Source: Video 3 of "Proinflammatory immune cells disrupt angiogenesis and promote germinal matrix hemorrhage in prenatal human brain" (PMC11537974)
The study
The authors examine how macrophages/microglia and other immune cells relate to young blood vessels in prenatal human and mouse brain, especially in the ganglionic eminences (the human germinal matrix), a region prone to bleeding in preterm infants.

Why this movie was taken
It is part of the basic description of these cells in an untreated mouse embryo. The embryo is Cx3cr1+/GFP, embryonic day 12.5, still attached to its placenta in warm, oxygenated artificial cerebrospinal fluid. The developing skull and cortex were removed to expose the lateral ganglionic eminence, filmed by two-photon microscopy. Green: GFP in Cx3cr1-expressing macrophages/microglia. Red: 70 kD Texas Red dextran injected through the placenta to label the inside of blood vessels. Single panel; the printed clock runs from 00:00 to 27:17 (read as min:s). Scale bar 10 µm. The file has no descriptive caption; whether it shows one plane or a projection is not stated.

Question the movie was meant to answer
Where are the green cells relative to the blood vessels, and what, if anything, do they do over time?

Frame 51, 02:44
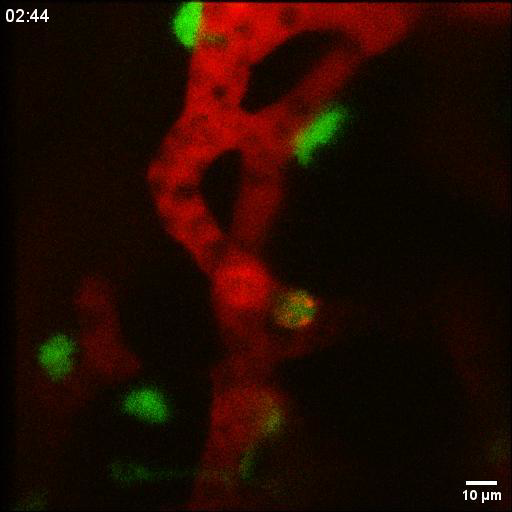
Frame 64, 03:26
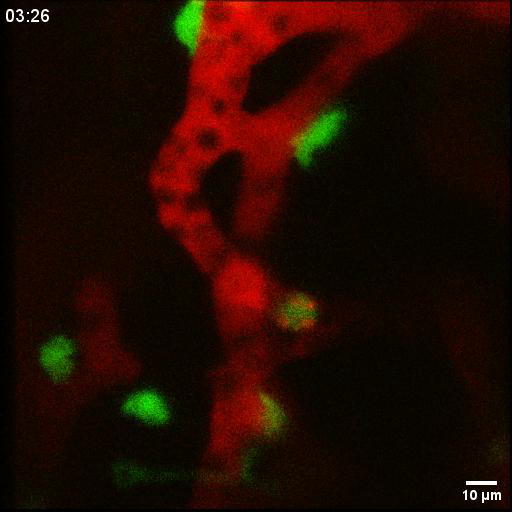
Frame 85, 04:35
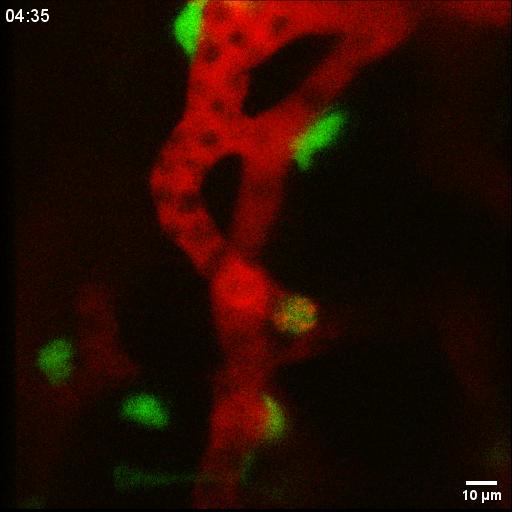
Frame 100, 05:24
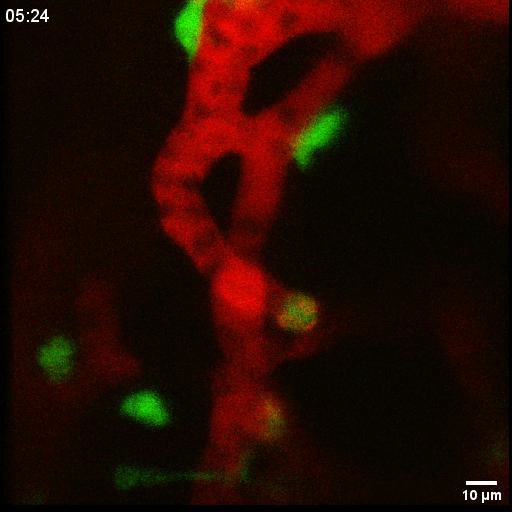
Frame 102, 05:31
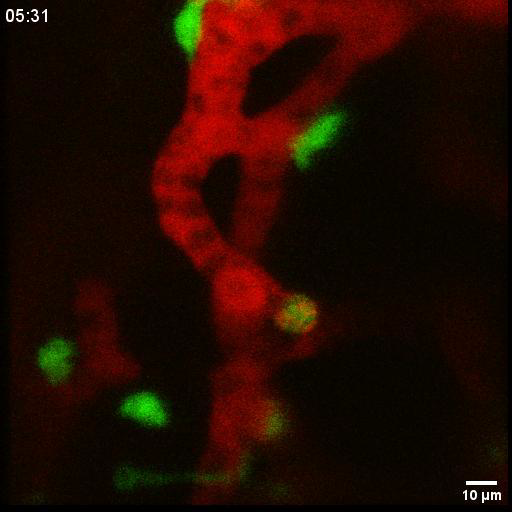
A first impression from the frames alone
Blood columns reverse, pause, restart and then stop together in all connected paths. Seen: dextran-excluding shadows in both arms move toward the lower trunk after about 02:20. They pause at about 03:35-04:50, move the opposite way, and by about 07:30 are almost still; later only a few cells creep up the right limb. Inference: changes shared by separate paths suggest a common pressure change (heart, placental supply, surgery or a junction outside the field) better than one local plug. This matters because about 20 of the 27 min record macrophages beside nearly stagnant blood, so the 'untreated' movie may describe cells under failing perfusion. An alternative is that low, oscillating flow is normal in some connecting vessels of so young a plexus.

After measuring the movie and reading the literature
Blood sloshes, then stalls, beside filmed macrophages
In one film of a mouse embryo brain kept attached to its placenta, the blood in a small vessel loop crept back and forth together in all four measured paths and then came almost to a stop for most of the remaining film, but the film cannot say whether the whole embryo's circulation was failing or only this loop.

What cannot be tested comes first: this file has no heart rate, cord flow or independent readable vessel, so whether the embryo was failing stays open.

The blood movement itself is real. Kymographs of four paths in one loop show blood-cell shadows sliding past walls that shift only about 1.4 px. Cells creep away from the lower trunk (frames 30-43, missed by the first reader), then toward it (43-65), pause, and move away again (90-140). Direction agrees in 4 of 4 paths and velocities correlate in 6 of 6 pairs (r = 0.67-0.78; shifted-trace maximum 0.36). The lasting joint stop holds in 3 of 4: runs above 0.1 µm/s end at frames 116, 123 and 109, but the right limb runs to 136 and moves again at 187-205 and 462-464. Onset of the second move is staggered (frames 80-103), and right-limb peak speeds are lower bounds.

The shared pressure drive is well supported; 'systemic' is not. The arms are parallel branches between common nodes, so one change in a feeder or drain gives the same picture.

Video 1 is the only usable comparison. There, 2 of 4 kymographed vessels exchange their cells almost every frame (lag-1 correlation about 0.05), so brisk flow exists in this type of preparation and the method detects it. In the same field loop limbs stall, drift and reverse. Slow, reversing loop flow alone is therefore no sign of a dying embryo.

Two measurements lean modestly to fading drive. Cell wobble after the stop is lower than in frames 0-30 in 4 of 4 paths; in the left and wide paths it nearly reaches the floor set by still GFP cells, whereas stalled cells in Video 1 wobble well above theirs. Lumens narrow late in 4 of 4. Against this, the drop is weak in the lower trunk, small relative to the earlier pause, and a local plug would also silence wobble. I hold fading perfusion at about 45%, a feeder or drain change at 26%, an ordinary low-flow loop at 22%.

The paper uses a matching still only to classify cell positions; I found no flow check in the passages read. Those positions are not undermined, but behaviour in this one clip was mostly recorded beside nearly still blood. One macrophage process grows after the stop and withdraws while blood remains stalled: one cell, no evidence of cause.

The nearest known case is zebrafish midbrain, where loop segments have low, bidirectional flow that falls before pruning. What is left as new is one mouse example and a caution about the preparation.

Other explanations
1. Ordinary low, reversing flow in a redundant connecting loop (about 22%). For: Video 1 shows it beside brisk vessels in the same type of preparation; zebrafish midbrain loops do this and then lose flow. Against: wide channel and trunk stop too, wobble is lost, no brisk neighbour is visible here (but dim edge vessels are unreadable).
2. Blockage or pressure change in a common feeder or drain (about 26%). For: the arms are parallel branches between shared nodes, so shared motion is expected and one change outside would stop all; rounded GFP cells lie in or at the trunk and side branch, and the authors mark one as inside a vessel. It would also remove pulsation. Against: no plug is seen arriving; cells still pass through the trunk late in the film. The first reader's argument excludes only a plug within one arm.
3. Handling, embryo movement or stage shift squeezing vessels (about 5%). Against: no matching wall shift after registration; motion before registration is unknown.
4. Artefact or aliasing (about 2%). Against: shadow patterns persist through the moves in the left arm (lag-1 0.87-0.96); the fast right limb is partly aliased.

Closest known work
Nearest: PMC3419171 (opened, passages), zebrafish midbrain. Same: loop segments with low, variable flow, often bidirectional before pruning (14 of 20), dropping irreversibly before pruning (12 of 12). Differs: larval fish, unidirectional neighbours, followed to pruning. Left as new here: one example in embryonic mouse ganglionic eminence, in which the limbs of a loop reverse together and 3 of 4 paths then stop, without pruning follow-up.
PMC4401640 (opened, passages): mouse retina and zebrafish; scheme of primitive plexus under low, oscillatory or no flow; no live mouse brain flow in passages read.
PMC11457502 (opened, one passage): two-photon of E13.5 Cx3cr1-GFP embryos with placenta attached; says oxygen supply by the cord is needed; no flow measurement in what was returned.
PMC8220266 (not opened, abstract): modelled uneven red-cell distribution in developing mouse retina.
PMC12340613 (not opened): adult mouse capillary stalls.
No report of coordinated reversal and arrest in embryonic mouse brain was found in the searches run.

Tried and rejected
Drift, repeated frames and saturation as the cause: rejected. Red-only intensity steps: real, cause unknown, do not explain the motion. Dim edge vessels as an independent control: uninformative. Registration borders as a record of tissue motion: too noisy. Aliased fast flow: rejected for left and wide paths, not for the right limb at its peak. Heartbeat inferred from cell jitter: in the first version from one path, now repeated in four paths with still GFP controls; it supports loss of fluctuating drive but cannot separate embryo failure from a local plug. Exact simultaneity across all paths: rejected. Literature on microglia after acute flow loss: search limit reached, so unsearched.

